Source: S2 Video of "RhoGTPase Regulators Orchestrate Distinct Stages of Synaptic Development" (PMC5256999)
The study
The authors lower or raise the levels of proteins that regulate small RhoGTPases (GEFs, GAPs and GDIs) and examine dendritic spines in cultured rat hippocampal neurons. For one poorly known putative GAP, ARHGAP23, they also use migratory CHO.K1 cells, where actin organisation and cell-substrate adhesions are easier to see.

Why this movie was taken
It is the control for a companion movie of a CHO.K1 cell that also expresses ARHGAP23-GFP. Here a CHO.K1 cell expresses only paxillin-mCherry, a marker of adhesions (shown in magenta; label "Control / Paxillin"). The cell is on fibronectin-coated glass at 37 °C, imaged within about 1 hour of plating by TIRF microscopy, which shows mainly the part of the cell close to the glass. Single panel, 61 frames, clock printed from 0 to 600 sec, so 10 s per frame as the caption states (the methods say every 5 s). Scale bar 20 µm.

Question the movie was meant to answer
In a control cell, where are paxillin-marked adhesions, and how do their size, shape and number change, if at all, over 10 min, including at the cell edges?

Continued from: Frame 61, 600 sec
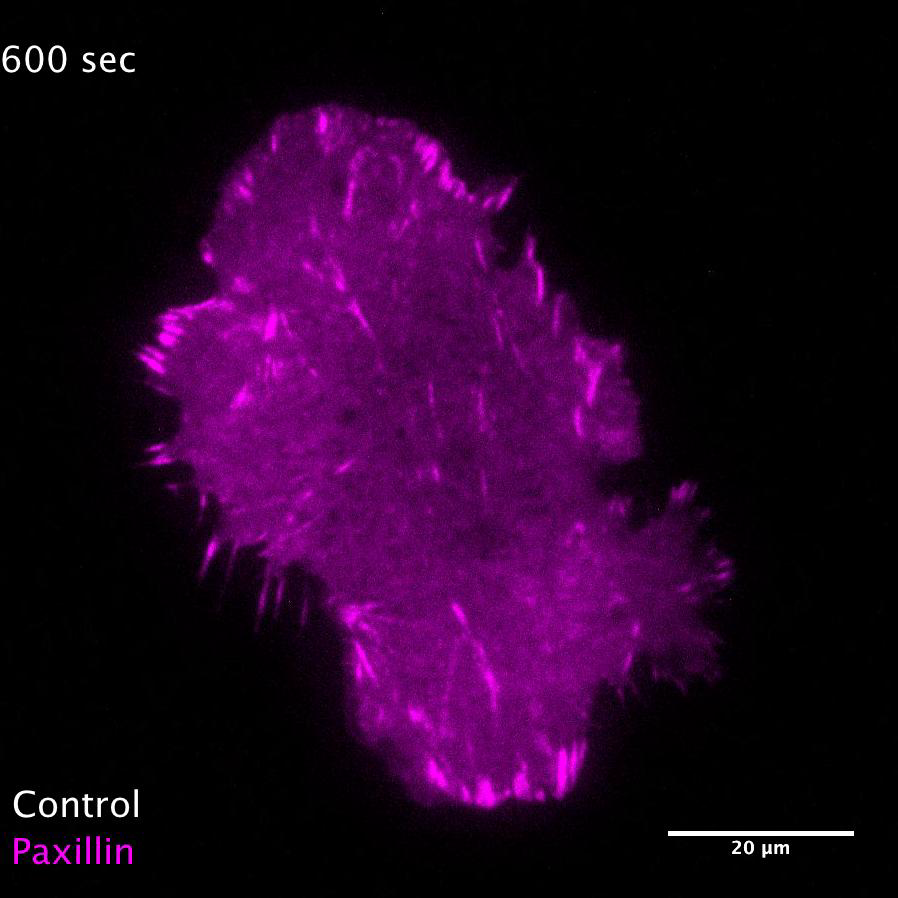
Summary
This spread CHO cell grips fibronectin through integrin adhesions marked by paxillin. Actin assembly, probably Rac-driven, extends membrane over small contacts, and actomyosin contraction probably enlarges some of these and pulls the edge back between them. Each margin ran this cycle on its own schedule. The broad lobe's outer margin advanced 6-7 µm from 0 to 310 sec with only faint puncta at its rim, stalled near 390 sec as puncta and short streaks gathered, and by 550-600 sec had retracted into spikes with paxillin clustered at a few tips. The left side withdrew: the upper-left corner crept in from the start, and the lower left from about 150 sec, leaving thinning adhesions on probable retraction fibres. From about 300 sec a new sheet grew beside a retained adhesion on the upper right. The lower lobe built a paxillin cluster facing the notch within 70 sec and kept it, while its left flank advanced about 4 µm in two steps (0-150 and 510-600 sec). The upper lobe advanced slightly, then held while streaks separated at its shoulder by 470 sec. The contact area stayed near 3000 µm² while its centre shifted about 3 µm away from the left margin, so local cycles added up to a slow net displacement. Many interior adhesions persisted, though the thick head of one in the upper lobe thinned.

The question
Paxillin adhesions lie mostly at the margin as radial streaks and clusters, with fewer, longer streaks inside (0 sec). Over 10 min the peripheral ones change most. Advancing edges carry small puncta (150, 310 sec), stalled or retracting edges carry short streaks or clusters (470, 600 sec), and stranded adhesions thin. Adhesions on the retracting left and upper-right margins often slide inward 2-5 µm, whereas interior streaks shift 1 µm or less and mostly keep their shape, with some dimming. Overall number and size show no trend: about 115-130 detectable spots, allowing for brightness, averaging 1.3-1.4 µm². That count is crude, because neighbours merge, bleaching and focus alter dim spots, and TIRF loses contacts that lift from the glass. One control cell, without its companion, says nothing about ARHGAP23's effect.

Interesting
1. The broad lobe's streaks appear as it stalls and retracts (390-600 sec). Adhesion growth may follow slowed protrusion. The order is fairly certain here, the cause is not: in U2OS cells, adhesions grew at an unchanged rate when tension fell by 75%, provided actin still flowed rearward (PMC3726642), and in spreading cells new adhesions formed during both advance and retraction (PMC2535565). Image paxillin with actin flow and a myosin or RhoA reporter, and add graded doses of a ROCK inhibitor at the stall.

2. The upper-right sheet emerges beside an adhesion that survived while neighbouring membrane withdrew and that had been gaining paxillin for minutes (0-390 sec). Retained adhesions may recruit Rac activators through paxillin. Confidence is moderate for the association and low for the mechanism, since it happened once in this cell; a similar sheet grows past a retained adhesion in the ARHGAP23 companion movie. The lower lobe's left flank is a second place to test this. Map many restart sites with a Rac sensor, or ablate retained adhesions.

3. Some interior streaks lie in line, as segmented tracks, and persist for 10 min. They could be mature focal adhesions along stress fibres, or early fibrillar adhesions. Their persistence is clear; their identity is uncertain. Stain for tensin, α5 integrin, zyxin and actin, and measure paxillin exchange by FRAP, because a stable shape can hide rapid turnover.

